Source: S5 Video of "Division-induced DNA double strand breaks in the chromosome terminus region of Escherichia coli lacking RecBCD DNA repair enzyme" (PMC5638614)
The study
The authors use sequencing-based marker frequency analysis and live-cell fluorescence microscopy to follow the terminus region of the E. coli chromosome in cells lacking the RecBCD DNA repair enzyme, and test which processes acting in that region matter.

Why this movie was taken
It shows an ftsKΔCTer recB double mutant, lacking RecB and the C-terminal domain of FtsK (the septum protein's DNA translocase, which also activates chromosome dimer resolution). Green foci are yGFP-ParB bound to a parS site at ydeV, between dif and TerC, so each focus marks a copy of this terminus locus. The magenta/dark image is probably the bright-field channel (not stated). Single panel, cropped around one starting cell, growing on an M9 glucose agarose pad at 30°C. One frame every 10 min; the printed number is the frame number (1 to 50), not a time. Scale bar 2 µm. Any arrows or stars are the authors' annotations.

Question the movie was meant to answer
How does the terminus focus behave in each cell and its descendants as this double mutant grows and divides?

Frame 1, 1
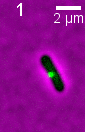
This single E. coli cell carries an intact-looking terminus locus at midcell, the usual place for this region late in the cell cycle. E. coli copies its circular chromosome from one origin in both directions, so the terminus is replicated last. In wild-type cells MatP helps hold sister termini near the division site until they part. FtsK, anchored in the septum, then pumps remaining DNA toward the correct daughter and activates XerCD at dif to resolve chromosome dimers. RecBCD acts on double-strand ends, either starting RecA-dependent repair or degrading the DNA.

This mutant lacks RecB and FtsK's C-terminal motor, so broken ends are poorly handled, and DNA caught at the septum is neither pumped clear nor resolved from dimers by XerCD. The movie asks whether every descendant still inherits a terminus, and whether losses depend on FtsK or arise without it.

Now the cell is a smooth rod about 3 µm long, not filamentous and with no clear constriction, so division does not seem imminent. yGFP-ParB forms one bright focus at ydeV over a faint pool of probably unbound protein. That focus means at least one copy; two unseparated sisters would look the same.

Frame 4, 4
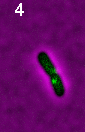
The cell has begun dividing, and its two sister terminus loci have just moved apart across the closing septum. In 30 minutes it lengthens from about 3.2 to 3.9 µm, and a midcell waist, barely suggested after 20 minutes, is now clear. Septation can proceed because the FtsK N-terminal domain, known to be needed for division, should remain in this mutant.

The ydeV focus first dims and spreads while still at midcell. By now yGFP-ParB forms a compact focus inside one future daughter and a second, about half as strong, beside the septum in the other. So ydeV has been replicated and its sisters have separated, and the original focus may already have held two copies. The weaker spot could be out of focus, carry less ParB, or lag at the septum without FtsK's pump; breakage cannot be inferred.

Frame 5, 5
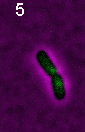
The two future daughters now each hold a terminus locus of similar strength, as septation continues between them. The waist has deepened, the halves bend slightly at it, and the pair has grown from about 3.9 to 4.2 µm, so wall synthesis continues at the septum and probably along the sides too. Whether the cytoplasms are already sealed apart cannot be told.

The weaker yGFP-ParB focus beside the septum keeps its strength, while the formerly bright one in the sister is now diffuse and lies slightly farther from the septum, toward mid-daughter. This supports two separated ydeV copies, and suggests that their difference in brightness ten minutes earlier came from focal depth or ParB loading. The blurring probably reflects a mobile or out-of-focus locus; it does not show DNA loss. The locus still near the septum could be delayed without FtsK's pump, but sister termini normally start there.

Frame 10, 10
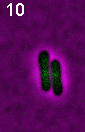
Division is complete, and each daughter has begun a new cycle. The daughters had already come apart and shifted past each other within 10 minutes of the last view, and have since lain side by side, probably pushed together by continued elongation against the pad. Over the last 40 minutes they lengthened from roughly 2.4 and 2.2 µm to 3.2 and 2.8 µm, so neither shows growth arrest.

The longer daughter inherited a terminus locus. Its yGFP-ParB focus sat near the new pole, left by the septum, for much of the interval, and now a weaker focus lies near midcell. Such migration is typical of the E. coli terminus and argues against lasting entrapment of this locus at the septum.

Its sibling showed no convincing focus for about 40 minutes after separation, but now has a midcell patch about as strong as its sister's, so it probably keeps its locus too. Because the longer daughter's focus also faded and then returned, dim ParB signal alone cannot establish DNA loss.

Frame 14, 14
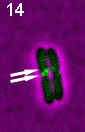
Both siblings are now preparing to divide, and each has visibly separated two copies of its terminus locus. Over 40 minutes they lengthened from about 3.2 and 2.8 µm to roughly 4.6 and 4.2 µm, with a clear midcell waist in the longer cell and a slighter one in its sibling.

Each cell first developed a distinct yGFP-ParB focus near midcell, so the first division gave both daughters a terminus. In the longer cell, that bright focus has resolved into two close spots, marked by the authors' arrows, showing that ydeV has been replicated and its sisters have parted. Both lie just on one side of the constriction; if they stay there, one copy must still cross the closing septum, without FtsK's pump to move it. At this spacing, however, normal segregation could still be under way.

In the sibling, the focus opened ten minutes earlier into two spots, one brighter, about 0.4 µm apart along the cell. Both are now faint, but such dimming was reversible before, so no loss is shown.

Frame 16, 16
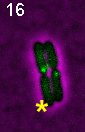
Both siblings are completing division, and their terminus loci now look unequally distributed across the septa. Each pair keeps growing, from about 4.6 to 5.1 µm and 4.2 to 4.8 µm, while the waists tighten sharply, so unequal terminus inheritance is not visibly stopping septation.

In the first pair, both ydeV copies had been just on one side of the constriction. The yGFP-ParB signal there blurs, then re-forms as a bright focus beside the septum with a fainter patch nearby, while the daughter across the septum shows none. The authors' asterisk probably marks that daughter. Two copies may have stayed on one side, or one may have been broken at the septum and degraded; the movie does not separate these. The missing pump need not be the cause: the authors' recB cells with intact FtsK also show two arrowed foci before division and then one focus-free daughter.

In the second pair, the two ydeV spots came to flank the tightening waist ten minutes ago. A compact focus now sits near one daughter's new pole, while the other daughter's fainter septal spot has faded, so its inheritance remains uncertain.

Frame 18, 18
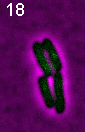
The first pair has finished dividing, and its marked daughter has still shown no terminus focus since septation. The two daughters are now offset at their former septum. The marked daughter stays near 2.5 µm over 20 minutes, while its sister reaches about 2.8 µm and the other pair lengthens together from roughly 4.8 to 6 µm. That lag fits a damaged chromosome, since broken ends without RecBCD are repaired poorly, but 20 minutes is too short to show arrest. The sister's yGFP-ParB has spread from a bright focus into a weak haze near the new pole. This resembles the earlier reversible fading, so its locus is probably retained.

In the second pair, yGFP-ParB first marked one daughter near the septum, then the other farther inside, where it is now fading. Because two ydeV spots had already parted across this waist, two copies seen alternately are far more likely than one crossing a closing septum, so both daughters probably inherited a terminus.

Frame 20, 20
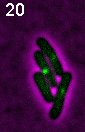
The three unmarked cells now each show a terminus focus, while the marked daughter still has none and barely grows. Its sister's haze has re-formed as a compact, bright yGFP-ParB focus, now near midcell. This confirms that the sister kept the locus, though one spot cannot show whether it holds one copy or two.

In the second pair, septation is complete and the siblings pivot apart. The longer one has a distinct focus on the midcell side of its new pole, the other a weaker one. Seeing both together supports the inference that each inherited ydeV, so this mutant can still segregate termini normally without FtsK's motor.

Over 20 minutes these siblings grow from about 2.8 and 3.2 µm to 3.3 and 3.8 µm, and the marked cell's sister from 2.8 to 3.0 µm. The marked daughter stays near 2.5–2.6 µm, now about 40 minutes with little elongation. That strengthens the case for terminus loss, probably with unrepaired chromosome damage, but the break itself remains unseen.

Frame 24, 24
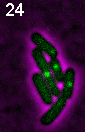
The two siblings of the second pair both divide, and sister termini visibly part in at least one of them. In the shorter sibling, a midcell ydeV focus gives way to foci on opposite sides of the constriction, the outer one weaker, so sister termini can part without FtsK's motor. In the longer sibling, the bright focus shifts to one side of the waist and then into that daughter's interior. The other daughter shows a weak yGFP-ParB patch just beside the septum as the waist closes, which has since dimmed, so it may have inherited a copy; its state is undecided.

The marked cell's sister resumes elongation, from about 3.0 to 4.1 µm or more. Its yGFP-ParB signal opens into two close spots, marked by arrows, then closes into one near midcell. It therefore carries at least two copies, either newly replicated or retained together at the last division; the rejoining probably reflects mobile loci overlapping.

The marked daughter remains focus-free and about 2.6 µm long after roughly 80 minutes, now a sustained growth defect consistent with an unrepaired chromosome.

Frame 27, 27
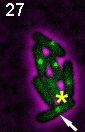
The lineage that already produced one focus-free daughter has divided again, and again only one side shows a terminus. In the first marked cell's sister, the midcell ydeV focus dims at the septum, then brightens inside one daughter and moves toward its middle. The other daughter, now apparently starred, has only diffuse yGFP-ParB, as expected if no parS remains to gather it. The authors' recB cells with intact FtsK show the same repetition, and here it occurs without FtsK's motor. Later recB work proposes heritable breakage, in which a broken replication fork leaves a chromosome tail that septation cuts each generation [PMC5862497]; this pedigree fits, but no break is visible.

In the second pair, the daughter with the weak septal patch now carries a clear, arrowed focus, and its sister keeps a weaker one, so that division delivered a terminus to both. The shorter sibling's daughters both retain foci too.

The first marked daughter stays focus-free and about 2.6 µm long, so its growth defect persists.

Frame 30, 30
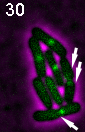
The microcolony is now splitting into two physiological states: cells with a terminus keep elongating toward division, while the two without one have almost stopped. The five focus-bearing cells each lengthen by roughly 10–25% in 30 minutes, to about 3–3.7 µm. Both focus-free cells stay near 2.4–2.6 µm, with diffuse yGFP-ParB throughout. The recently starred daughter thus seems to join the older one in growth failure, as expected if neither can rebuild a damaged chromosome without RecBCD, though 30 minutes is short.

One daughter from the second pair bends near midcell, and its ydeV focus weakens into two faint patches marked by arrows, apparently flanking the bend. This probably shows sister termini parting as constriction starts, although crowding by the cells at its ends could also bend it and the patches are barely above background.

The other four foci blur or fade and re-form, consistent with mobile loci rather than new losses.

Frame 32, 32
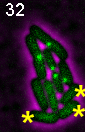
Septation now strips the terminus from one cell's progeny entirely, while a neighbour segregates it normally. In the bottom cell, the single arrowed ydeV focus lay near the future division site. As that cell splits within 10 minutes, the focus vanishes, and both starred daughters hold only diffuse yGFP-ParB in two successive frames. Losing it on both sides could mean that the septum closed on unresolved sister termini, such as a chromosome dimer that XerCD cannot resolve without FtsK's C-terminal domain. Yet the authors' dif cells lose both foci only after a long division delay, and this cell divided 70–80 minutes after birth, no later than its neighbours. Double losses also occur in about 10% of heritable events in recB cells with intact FtsK [PMC5862497], so the cause stays open.

The bent cell has also divided. Its two faint patches were followed by a focus in only one daughter; the other, next to the bottom pair, is the third starred cell.

In the central cell, one focus becomes two bright ones across a new waist, so segregation still succeeds without the motor. The uppermost cell's focus fades and returns, so the new losses still need confirming over time.

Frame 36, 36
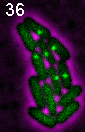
Two more cells divide, and the lineage that has already produced two focus-free daughters now produces a third. The uppermost left cell is the surviving sister of the second one. Its midcell ydeV focus resolved into two foci, arrowed, flanking the septum. Within 10 minutes the focus in the now starred daughter vanished, while its sister's persisted. Simple retention of both copies on one side does not fit here. More likely, DNA still spanning the septum broke and degradation by nucleases other than RecBCD reached ydeV, which lies about 10 kb from dif [PMC5862497]. The authors' recB cells with intact FtsK show the same sequence, foci on both sides of a waist and then one gone. Loss in three successive generations fits inherited chromosome damage; the break itself is unseen, and two focus-free frames are early evidence.

Caution is warranted because one central daughter's focus dimmed and vanished for 10–20 minutes, then returned. In the neighbouring uppermost cell, two foci separated and both daughters kept one, so this division succeeded without FtsK's motor.

The three cells starred earlier have stayed focus-free for about 40 minutes, strengthening those losses. The two oldest focus-free cells have barely lengthened, whereas the two dividing lineages each grew roughly 20%.

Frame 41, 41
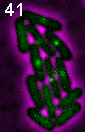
The microcolony now grows almost entirely through its terminus-bearing lineages, with no convincing new loss. The six cells that keep ydeV lengthen by roughly 25–45% in 50 minutes, while the five focus-free cells at the lower end elongate by less than about 10%. The latest starred daughter stays focus-free throughout and gains only about 10%, so its loss now looks real, and its growth is probably slowing as unrepaired DNA damage takes hold.

Its sister's locus stays near the new pole for about 30 minutes, then moves to midcell within one 10-minute step. Loss in one daughter therefore does not visibly stop the other's terminus from taking its usual position for the next division.

The lower central cell now shows a slight waist with yGFP-ParB concentrated beside it, probably an early septum closing near the terminus; its inheritance is undecided. The upper central cell's focus vanishes, returns and has weakened again, so its present haze is not evidence of loss.

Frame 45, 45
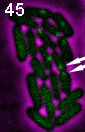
All six terminus-bearing lineages reach septation within about 40 minutes, but they part their termini with very different success. The top cell's signal disappears, then returns as a focus in each daughter, the second faint; the right-hand diagonal cell likewise ends with a clear and a faint focus. In the right-hand middle cell, two arrowed ydeV foci flank a tight waist. Its sister loci have therefore parted without FtsK's motor, though earlier parting did not guarantee inheritance.

The sister of the latest starred cell fares worse. Its yGFP-ParB focus is bright beside the septum, on the side of the daughter nearer the oldest focus-free cells, then is absent from both daughters. At least one daughter may lack the terminus, which would be the fourth successive loss in this lineage, as expected if damage is inherited; but one focus-free frame is provisional.

The upper central cell shows a focus beside one daughter's new pole and none in the other daughter, after a trace there at septation. The lower central cell parts two foci, yet one daughter's bright focus has just vanished, perhaps only fading.

The long-standing focus-free cells barely elongate, consistent with persistent chromosome damage.

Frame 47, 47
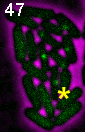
Another division now appears to lose a terminus after its two copies had visibly separated. In the right-hand middle pair, both arrowed ydeV foci fade within 10 minutes of flanking the tight waist. A faint yGFP-ParB focus then returns in the upper daughter, while the lower one, apparently the newly starred cell, shows none. This mother was itself the sister of a focus-free cell, so the loss seems to repeat in a second lineage. As in the earlier upper-left division, this fits DNA spanning the septum being cut and then degraded back past ydeV by other nucleases, but neither break nor degradation is visible, and two focus-free frames are provisional.

Recovery elsewhere shows why waiting matters. Most foci dimmed together ten minutes ago, as a focus shift would cause. The lower central daughter whose focus had vanished has regained one, and its sister keeps a bright focus, so that division delivered ydeV to both. The two daughters of the earlier starred cell's sister still show mainly diffuse signal, with a weak patch in one of them ten minutes ago, so a double loss is not established. Two foci near the top have also faded, with no verdict yet.

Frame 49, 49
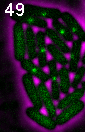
The left-flank division was probably not a double loss: one of the daughters, just above the oldest focus-free cells, regains a yGFP-ParB focus that becomes bright over two successive frames. A terminus can therefore go undetected for several frames, probably through locus motion in depth or weak ParB loading. Its sister keeps only weak diffuse signal, so loss on one side now fits better.

The upper central pair shows the same uncertainty. The daughter without a focus since septation now carries a bright one, while its sister's focus beside the new pole is gone. Each has shown ydeV at some point, so neither is a secure loss. In the cells around them, the top pair and the diagonal pair, all four daughters carry a focus, so these lineages still transmit ydeV without FtsK's motor.

The newly starred cell remains focus-free, strengthening that loss. Its sister's faint focus broadens and dissolves into haze, so whether it keeps a terminus is undecided.

The five oldest focus-free cells hardly lengthen, as expected with chromosome damage they cannot repair. Losses here are compatible with DNA pumping not being required, but in ftsKΔCter strains unresolved dimers alone leave about 15% of cells without a focus [PMC5862497], so a single loss cannot be assigned to either cause.

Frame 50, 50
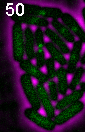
One lineage is now parting its termini without FtsK's motor, and its sister cell has just divided. In the upper daughter of the former lower central cell, the single midcell ydeV focus becomes two bright, close yGFP-ParB foci within 10 minutes. They appear to flank a slight waist, so its sister loci have probably been replicated and are separating at the future division site. This does not guarantee inheritance, because earlier pairs parted visibly before a focus disappeared. The lower daughter has split in the same 10 minutes, where its bright focus lay, leaving only a faint patch beside one new pole, so its inheritance is undecided.

Most other foci, including those in the top, diagonal and left-flank cells, soften together into hazes at similar positions. Such widespread fading suggests a focus shift rather than simultaneous losses.

The oldest focus-free cell has grown only from about 2.5 to 3.3 µm in over 5 hours, and no starred cell has divided. Over the whole movie, some lineages transmit the terminus while others produce focus-free daughters generation after generation. Terminus loss in recB cells therefore does not need FtsK's translocase; septation acting on unresolved or broken DNA remains a likely cause, though no break is visible.

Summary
E. coli replicates its terminus last, usually at midcell, then moves one copy into each daughter as the septum closes. Here FtsK can still support division but cannot pump DNA or activate XerCD, and broken ends lack RecBCD. Counting from frame 1, the starting cell divided by 50 min (frame 6), with a ydeV focus later confirmed in both daughters. One of them founded a line that shed a focus-free cell at three successive divisions, at 150, 250 and 340 min (frames 16, 26 and 35), and probably a fourth after 430 min (frame 44). In the third case sister foci had parted across the septum before one disappeared. The other daughter's progeny split: one branch transmitted ydeV at every division that could be judged, while in the other branch, at 300 min (frame 31), one cell lost its focus in both daughters and its sister lost it in one, with a further loss at about 460 min (frames 46–47). Terminus-bearing cells kept elongating and dividing, mostly every 60–110 min; long-standing focus-free cells grew very slowly and none divided. By 490 min (frame 50), one central cell had newly parted two foci.

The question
The movie answers partly. Some divisions give both daughters a terminus focus, but others leave one daughter, or once both, without one. Frames 14–16, 25–26, 30–31 and 34–35 show losses, and persistence to frame 41 or beyond makes these convincing; those at frames 44–50 are provisional because foci fade and return. Terminus loss in recB cells therefore does not require FtsK's C-terminal translocase, and it recurs in the same line as in the authors' recB cells. One microcolony cannot give a frequency, but published counts do: 15.8% of generations start a loss and 82.8% of losses are passed on in ftsKΔCter recB, against about 18% and 75% in recB [PMC5862497]. Unresolved dimers alone leave about 15% of ftsKΔCter cells focus-free [PMC5862497], so an individual loss, above all the double one, cannot be assigned to a cause. Neither breakage nor degradation is directly visible.

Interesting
1. Sister foci separate before one disappears (frames 34–35, probably 45–47). DNA spanning the septum may be cut, then degraded past ydeV. Moderately sure of the sequence, unsure of the cause. Image a septal marker with two loci flanking dif, at one-minute intervals with z-stacks, and test nuclease deletions.

2. Focus-free cells stay about 2.1–2.9 µm long until frame 41 and reach only about 2.4–3.3 µm by frame 50, without dividing or filamenting. SOS induction by double-strand ends needs RecBCD, so the SOS division inhibitor should not act [PMC5862497]; growth itself probably fails. Sure of the growth defect, less of its reason. Combine an SOS reporter, a DNA stain and a viability dye.

3. Losses cluster by lineage: three or four successive divisions of one line and two of another, beside a branch with no convincing loss. This fits a heritable broken-fork tail, as proposed for recB [PMC5862497], but two lines are a small sample and dimers may contribute. Compare pedigrees from hundreds of mother-machine lineages with random-loss simulations.

